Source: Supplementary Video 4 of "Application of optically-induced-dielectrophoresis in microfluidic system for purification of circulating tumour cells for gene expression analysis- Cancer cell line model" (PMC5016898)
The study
The authors build a T-shaped microchannel (main channel 1000 µm wide, side channel 400 µm wide) whose floor is a light-sensitive silicon layer. With an AC voltage applied (8 V, 100 kHz chosen for operation), a projected light pattern creates a local non-uniform electric field that can exert force on cells. Samples are human blood cells spiked with PC-3 prostate cancer cells, or blood from a patient with cancer, already depleted of most red and white cells and suspended in sucrose solution.

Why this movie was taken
The file has no descriptive caption, so the exact step and sample are unsure. It is a single bright-field view, apparently of the junction, with the side-channel opening probably at the bottom between the two dark corners. Small dark dots are probably cells; type cannot be told without fluorescence. The yellow-orange band is projected light, probably the rectangular bar (150 µm wide; set speed 100 µm/s). No clock or scale bar is seen in the supplied frames.

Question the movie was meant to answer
How do cells in the channel respond, if at all, when a light pattern moves through the field?

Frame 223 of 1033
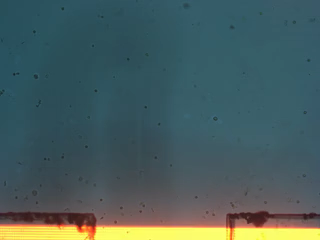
The system is a sparse suspension of human cells in low-conductivity sucrose above a light-sensitive silicon floor, at the junction of the main and side channels, and its cells are labelled before any of them is moved. Through a first fluorescence filter one cell in the main channel glows. A second adds about 20 small cells, nearly all of them nucleated. A third, evidently a nuclear stain, marks some 90 bodies, the first cell among the brightest. The labels are not named here; related work used EpCAM and CD45 antibodies with Hoechst (PMC6266761). The lone cell is therefore probably an EpCAM-positive tumour cell, and the others probably residual leukocytes, although many nuclei carry neither surface label.

In bright field that cell is a ring about 13 µm wide, still where it fluoresced. The rest lie unsorted, with no row along the light's edge just inside the side-channel mouth. Illuminated silicon conducts, so with AC voltage applied the light becomes a movable virtual electrode with a steep field at its edges. In sucrose near 100 kHz, viable cells are generally drawn toward strong field; pull grows roughly with cell volume and depends on membrane integrity, so leaky dead cells should follow poorly. Nothing yet shows whether voltage is on.

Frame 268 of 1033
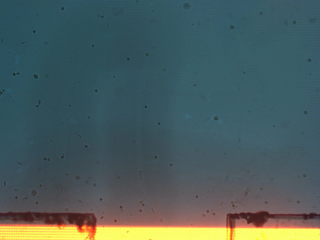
The cells are essentially at rest, and the light edge has not moved either, so this stretch serves as a baseline. Most sharply focused cells keep their places and spacing, as expected if they have settled on the floor with bulk flow nearly stopped. A few on the side of the larger ringed cell creep about 2 µm along the main channel, while a paler ring on the opposite side shifts several micrometres the other way. Such small, unmatched movements suggest weak residual flow, probably felt more by cells still above the floor, rather than a shared pull toward the light.

Cells by the side-channel mouth do not approach the edge. This does not show that they cannot respond: dielectrophoretic force falls steeply over tens of micrometres from an edge, adhesion could hold settled cells, and the voltage may be off. The test comes when the edge reaches them.

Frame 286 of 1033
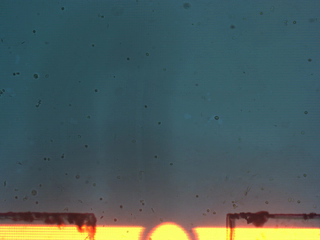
The cells still hold their places, but the field they will meet is being redrawn: a light disc with a dark surround has entered from the side channel and is heading straight for the main channel. If voltage is on, the disc is a separate virtual electrode, and the dark gap leaves a steep field at its rim, cut off from the light band, which stays put. The disc is roughly 120 µm across, if the mouth is 400 µm, so it could address a few cells at a time, probably to collect selected ones.

Its leading rim has only just passed the band's edge, and the cluster of small cells near the mouth keeps its spacing. The larger ringed cell creeps another 2 µm or so along the main channel, matching the earlier residual drift. With most cells still tens of micrometres from the rim, this stillness does not yet test their response. The moving disc, rather than the band's edge, now looks set to provide that test.

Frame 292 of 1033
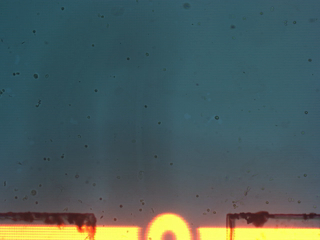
The cells near the mouth still do not respond, although the light pattern aimed at them has moved about 30 µm into the main channel. A dark centre now shows that it is a ring rather than the filled disc I described. If voltage is on, the illuminated annulus, roughly 50 µm wide, is an electrode with steep field at both its outer and inner edges. Cells drawn to strong field should gather on the light. Cells repelled by it could instead be caged in the dark core, so the design alone does not reveal which sign of force applies.

The small cells beside the ring keep their spacing about 40 µm from its rim, and an elongated particle only 20–25 µm away also stays put. The field may be too weak at that distance, or adhesion or low polarisability may be holding them. A faint object that lay just ahead is now lost in the glare, so its capture cannot be judged. No cell is evident in the exposed core.

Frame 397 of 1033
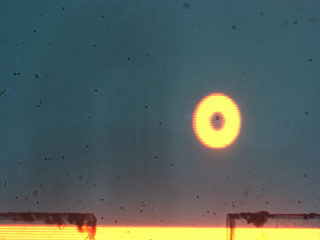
The cells are still not carried by the light; instead the ring has come to one of them. It crosses the main channel, turns toward a ringed cell about 13 µm wide and stops with that cell in its dark core. This is the one cell that carried the first surface label, so the target was probably chosen as an EpCAM-positive tumour cell rather than by size. The cell ends within a micrometre or two of where it began, although the illuminated band swept over it. Two small cells under the ring's path also reappear with their spacing intact, shifted only by the shared 2 µm drift.

These cells met the steep edges directly, so distance no longer explains their stillness. The voltage may be off during positioning, the ring may pass too quickly, or adhesion may hold them. The enclosed cell sits nearly 10 µm off-centre and does not shift during the pause, so caging by repulsion is not shown. Fully exposed, the ring is about 150 by 170 µm, larger than my earlier 120 µm estimate.

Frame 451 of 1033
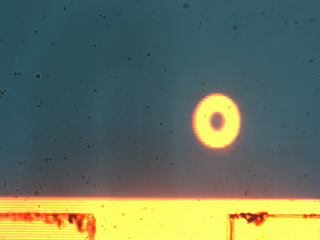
The cells now respond to the light, abruptly enough to suggest that the voltage has been switched on, and the direction points to attraction. At about frame 421 the enclosed cell starts to leave the ring's dark core while the ring stays still. It crosses the inner edge within a few frames, then edges outward over the illuminated annulus, ending about 45–50 µm from the starting point. Its polarised interior is probably being drawn into strong field. This argues against caging by repulsion and fits positive dielectrophoresis. At the same moment a faint unlit body well away from the ring sharpens into a dark streak, as a flattened cell would if the new field turned it. That body carried the nuclear stain, so it is not simply a red cell.

The light band then advances about 85 µm into the main channel. Several small cells it covers shift roughly 15–25 µm back toward the side channel, against the edge's travel, while most distant cells show only the shared 3 µm drift. They are probably pulled into the oncoming light but overtaken rather than carried with it. Electrically driven fluid flow could contribute.

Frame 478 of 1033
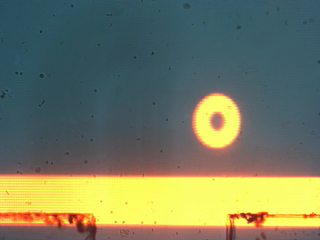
The cells now divide by response, which simple attraction to light does not fully explain. The band, its rear edge now exposed and its width matching the 150 µm bar, advances about 65 µm. A large pale cell and a small dark neighbour keep pace some 10–15 µm ahead of its front. A second pale cell, starting over 50 µm ahead, is driven roughly 45 µm the same way. That looks like pushing: either repulsion, as expected of poorly polarisable or leaky cells, or electrically driven flow carrying cells above the floor. I was wrong to imply that cells are only overtaken.

Other cells still fit attraction. A nearby pair slips 8–10 µm toward the light while the bar approaches, and several small cells now line the inside of the rear edge, perhaps towed. The cell on the ring holds still while many unlit cells drift 10–20 µm along the main channel, consistent with trapping, although adhesion could also hold it.

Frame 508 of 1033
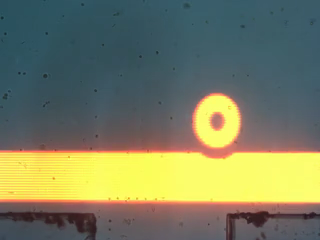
The bar now collects small cells at its edges while leaving others unmoved beneath it. This fits attraction to field gradients, since the field above the uniformly lit interior should be nearly even. As the bar advances about 70 µm, a row of about seven small cells rides just inside its rear edge. Some were already there; others lay almost still under the light until that edge picked them up.

At the front, one of two neighbouring cells jumps roughly 45 µm into the light, then stays put as the bar passes over it. Its partner first slips toward the light, then travels with the front edge. Riding ahead therefore need not mean repulsion, as I suggested; the large pale cell still keeps pace and remains ambiguous. Cells behind the bar follow only 30–40 µm, perhaps through attraction or induced flow.

The ring's dark surround cuts a notch into the bar, probably protecting its cell, which holds still while most unlit neighbours drift 10–15 µm.

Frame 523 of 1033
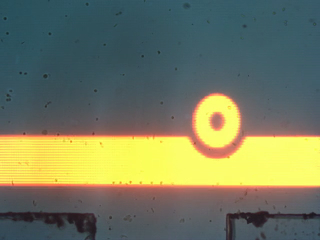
The bar is now hauling cells at both edges as it advances about 48 µm, the clearest sign yet that attraction to steep field can overcome drag. The row inside the rear edge, of which at least six are clear, travels the same distance. One cell rides steadily about 17 µm inside the front edge, so leading the bar needs no repulsion. Another, initially unlit, slips roughly 30 µm into the light against the bar's travel, then is partly towed. The cell sitting mid-bar moves only about 7 µm, toward the rear edge now nearing it, as expected in a nearly even field.

An elongated cell also swings from lying along the rear edge to crossing it, then follows. Its induced dipole probably aligns with the field, as a red cell's can.

The large pale cell still leads just outside the front, so repulsion or induced flow remains possible there. The distant large ringed cell stays put while unlit neighbours drift 5–13 µm, perhaps because it adheres to the floor.

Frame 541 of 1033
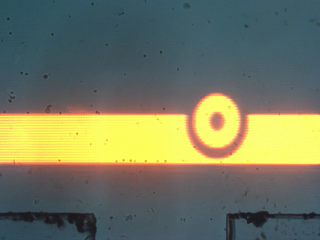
The bar's edges keep trapping cells, but not every cell is held tightly enough to keep up. As the bar advances about 66 µm, the row inside the rear edge travels nearly the full distance, including the elongated cell still lying across that edge.

At the front, one unlit cell slips about 8 µm toward the approaching light, joins a cell already there, then advances with it just outside the edge. This weakens repulsion as the explanation for cells riding ahead: steep field on the dark side can probably hold them too. The large pale cell also keeps pace, until it meets or overlies a nearby pair; its mechanism remains uncertain.

Another cell, initially about 18 µm inside the front, follows for roughly 20 µm, then nearly stalls and ends about 60 µm inside. Drag or floor friction probably exceeded its trapping force, leaving it in more even field. The distant large ringed cell again barely moves, consistent with adhesion.

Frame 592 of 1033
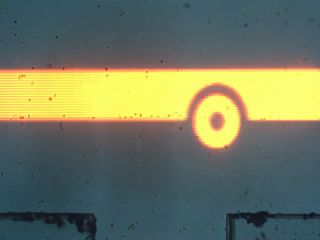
The moving field has now captured the large ringed cell, and attraction explains its path best. It barely moves until the bar's front is about 45 µm away, then travels roughly 50 µm against the bar's motion in under ten frames, crossing the front into the light before slowing abruptly to creep. Steep field near the edge probably pulled it in; the more even field inside then stopped pulling. I was wrong to favour floor adhesion for this cell: it was probably just beyond the field's reach.

On the way it passes the large pale cell, which keeps moving ahead of the front in the opposite direction. Both are nucleated and neither carried a surface label. A single local flow cannot carry both opposite ways at one height, so the pale cell is probably repelled, as a leaky cell would be, unless the two ride at different heights in a circulating flow.

The bar tows the row inside its rear edge for nearly its full 135 µm advance. An elongated pair enters the light, creeps back beneath it and slips out behind the rear edge, so trapping is incomplete. The cell on the ring stays within about 5 µm as the bar sweeps past the ring's dark surround, consistent with sparing one chosen cell while clearing others.

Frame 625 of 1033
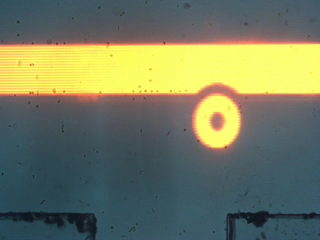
The bar's rear edge has now picked up the large ringed cell. While evenly lit, the cell creeps about 5 µm back toward that edge; once the edge comes within roughly 20 µm, the cell reverses and is towed about 30 µm forward, staying just inside it. This is what a steep-field trap should do. The cell's thin elongated neighbour stays almost still and slips out behind, perhaps because its smaller volume gives weaker pull, or because it sticks or is poorly polarisable.

The bar advances about 75–80 µm. The rear row largely keeps pace, but at least two small cells are left behind where several crowd the edge, so not all stay trapped.

At the front, two unlit cells slip roughly 12 and 20 µm toward the oncoming light. The first is then carried forward; the second has just reached the edge. Other cells lag inside the bar, where pull is probably weak. The pale cell still leads ambiguously, and the cell on the ring holds within a few micrometres.

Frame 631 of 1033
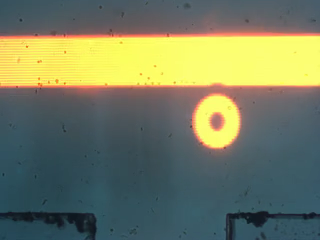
The bar is now pulling in cells from both dark sides, which strengthens attraction to steep field as the main force. As it advances about 25 µm, one unlit cell jumps roughly 45 µm, and another cell at the front about 25 µm, against its travel into the light. Inside, the first then lags slowly behind the edge while the second stalls, as expected where the field evens out.

Behind the bar, the two small cells I described as left behind follow it, and one closes about 30 µm early on. They end close to or perhaps across the rear edge, so such losses can be temporary. The large ringed cell and most of the rear row are towed the full distance.

The ring attracts too: an unlit cell moves roughly 20 µm to its outer rim, well beyond the few micrometres of nearby drift. Its chosen cell stays put, but the ring could therefore collect unwanted neighbours.

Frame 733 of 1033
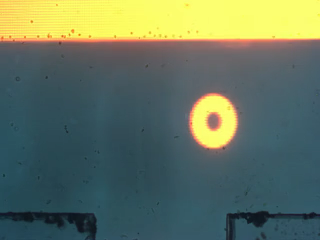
The bar finishes its sweep and stops, and the cells show where its trap holds them at rest. Before stopping, it advances about 140 µm and its rear edge gathers cells that had lain under even light, so more than 20 now line it. Once it stops, most of the row relaxes about 5–8 µm deeper into the light, and the large ringed cell about 20 µm. Drag during towing probably held them against the edge; without it, attraction or induced flow can carry them further in.

Not all cells comply. One small follower stalls roughly 110 µm behind; another still creeps toward the edge, slowing as it comes. A pale cell that was under the bar is displaced about 55 µm backward, out past the rear edge, and rests as a faint ring. That suits repulsion of a leaky, poorly polarisable cell, or induced flow.

The light ring, with small cells now around its rim, has just shifted about 10 µm along the main channel; its chosen cell has not visibly followed yet.

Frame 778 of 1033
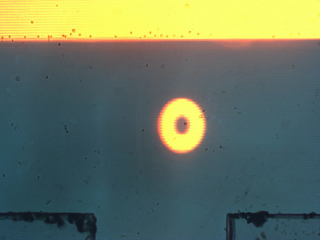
The chosen cell, presumed to be the ringed one on the annulus, is now towed by the light, so adhesion cannot explain its earlier stillness. As the ring travels about 95 µm along the main channel, this cell first lags about 10 µm, then keeps pace just inside the trailing outer edge. It also slides around the annulus toward the point directly behind the ring's centre. Drag is probably pressing it toward steep field until attraction balances it.

Smaller cells escape. One is carried perhaps 15 µm at the leading edge, then stalls while the annulus passes over it and the dark core reaches it. An elongated particle barely moves as it is overrun, and those around the rear and lower rim are left behind. Lower volume, weaker polarisability or adhesion could explain this. My worry about collecting neighbours looks overstated.

The bar's row stays put, holding the cleared cells apart. The ring finally turns slightly toward the side channel, probably the chosen cell's destination.

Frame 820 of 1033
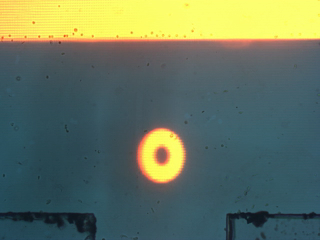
The chosen cell is now being steered, and it stays trapped through a change of direction. As the ring moves about 110 µm obliquely toward the side-channel mouth, this cell covers nearly the same distance. It remains just inside the outer edge while sliding around the annulus until it again lies almost directly behind the ring's centre. This fits drag pulling the cell backward until attraction to the steep field near the rim balances it, with little to stop it sliding along the rim.

The ring remains selective. The small cell in its dark core and the elongated particle beneath its light both stay within a few micrometres of their positions as the annulus passes over them. The small cell ends outside the trailing edge. Weaker pull or adhesion could explain this.

Cells along the stationary bar shift about 5 µm along the main channel, as unlit neighbours do, yet stay beside the edge. The bar probably holds them mainly across its edge, with little restraint along it.

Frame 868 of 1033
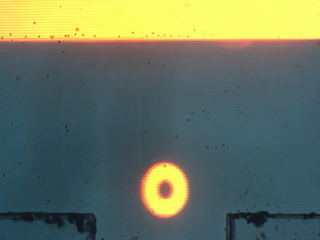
The chosen cell is being towed straight toward the side channel, and it settles into the position where drag and attraction balance. The ring travels about 105 µm and its front rim reaches the mouth. The cell follows for about 90 µm, with most of the shortfall coming from its steady slide, about 30 µm sideways relative to the ring's centre, until it lies directly behind that centre. The slide slows without overshooting much, as expected for a cell this small, where viscous drag removes inertia. The cell stays about 10 µm inside the rim, so its trap holds at this speed.

Its cargo stays clean. An elongated particle that began beside the cell is left behind in the dark. Ahead, one small cell is overrun and moves only about 10 µm, against the ring's travel, ending near the dark core; an elongated neighbour hardly moves. Weak polarisability, small volume or adhesion remain possible reasons.

The bar's row shows only the usual 3–5 µm drift, so it still keeps the cleared cells away.

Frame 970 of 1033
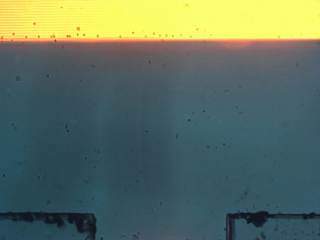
The chosen cell has been carried out of the main channel into the side channel. It travels more than 200 µm at the ring's own pace before it leaves view, keeping within roughly 10 µm of the trailing rim. It no longer slides around the annulus, so it has probably reached the stable point where drag and attraction balance at this speed.

It appears to leave alone. The small cell that the ring overran earlier ends outside the rim, shifted under 10 µm, and its elongated neighbour barely moves although the light has crossed both. Both took up the nuclear stain, the elongated one strongly, so having DNA is not enough to follow; a leaky membrane, small volume or adhesion could hold them. Selection is therefore partly by label, when the operator chose this cell, partly spatial, through the bar's clearing, and partly by how strongly each cell responds.

The bar still holds its row, which shows only the usual drift. One small cell just outside its edge creeps about 13 µm against that drift toward a nearby pair, perhaps through attraction between field-induced dipoles. Final collection lies beyond view. The cell's label supports a tumour cell, probably EpCAM-positive, but whether it is PC-3 or from a patient is not shown.

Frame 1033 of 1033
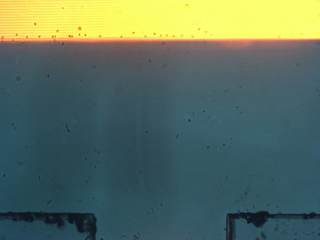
The sorting ends with the cells held apart: the light ring's glow fades from the side-channel mouth early on, so the chosen cell has probably gone farther in, although its release and recovery are never seen. The small cells left in the mouth shift only 2–3 µm, so none visibly follows.

The stationary bar is still attracting cells. The small cell waiting just outside its edge appears to join the nearby pair, and one cell from that cluster ends about 15 µm deeper in the light than the row, moving fast at first and then slowing. That suits attraction across the edge into more even field, though crowding makes identity uncertain, and repulsion between neighbouring dipoles or induced flow could contribute. A pale cell outside also moves about 9 µm toward the edge and darkens, perhaps by turning in the field.

Elsewhere in the row, some cells slide up to about 10 µm along the edge while others hardly move, so restraint along it varies from cell to cell, perhaps through adhesion.

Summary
The movie first identifies cells by fluorescence, then sorts one of them with light. Three filters show one cell with a first surface label, about 20 small cells with a second, and some 90 nuclear-stained bodies (frames 1–221). Comparable work used EpCAM and CD45 antibodies with Hoechst (PMC6266761), so the lone cell is probably an EpCAM-positive tumour cell among residual leukocytes. In bright field that cell is a ring about 13 µm wide. The illuminated silicon acts as a movable electrode: an intact cell in sucrose is drawn toward steep gradients near light edges, while drag and adhesion oppose it. Cells lie nearly still at first (223–292), and a light ring encloses the labelled cell without moving it (397). At about 421 it jumps onto the annulus while a distant unlit body turns on edge, suggesting the voltage has just come on. A bar then sweeps the main channel (439–690), gathering small cells at its edges and capturing a larger ringed cell (565–625). A dark surround spares the chosen cell. The bar stops with more than 20 cells along its rear edge (733), though others escape. The ring tows the chosen cell across the cleared area (733–868) and into the side channel (by about 953). By 1033 the row remains.

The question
Cells do respond to moving light, but unequally. Many are attracted to its edges, some from about 45 µm away, and several are towed. Cells under even light move little, some slip out behind, and a few pale ones move away from the light. Frames 508–631 show towing by the bar; 733–953 show one cell steered through turns by the ring. The movie answers the behavioural question clearly, the mechanism only partly: positive dielectrophoresis fits best, yet induced flow and adhesion are not excluded. Voltage timing and label names are inferred, and viability and sample origin are not shown. Recovery lies outside this movie; in companion Video 5 a bar tows a single ringed cell along the same side channel, but that it is this cell is not proven.

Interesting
First, two large nucleated cells without surface label pass each other in opposite directions at the bar's front (565–571): a dark ringed one enters the light, a pale one keeps leading it. The pale cell may be leaky and repelled. In a related device 10 Vpp at 100 kHz lysed cancer cells (PMC7345979), so the field itself could contribute, although this cell was already pale before it responded. Confidence is moderate, since circulating flow at different heights could mimic this. A membrane-integrity dye, a frequency sweep and passive beads would test it.

Second, the towed chosen cell slides around the annulus until it lies behind the ring's centre (778–868), and the row relaxes deeper into the light when the bar stops (733). This suggests a balance between drag and attraction that could measure single-cell polarisability. I am fairly confident of the balance, less of its cause. Stepping ring speed and voltage would test it.

Third, some bodies turn when the field appears (421), and an elongated cell swings across the bar's edge (523). I first thought of red cells. The elongated cell indeed shows no nuclear stain, but one body that turns at 421 is nucleated, so reorientation probably depends on shape rather than cell type. Confidence is low to moderate; switching the voltage while imaging labelled red cells and leukocytes would test it.

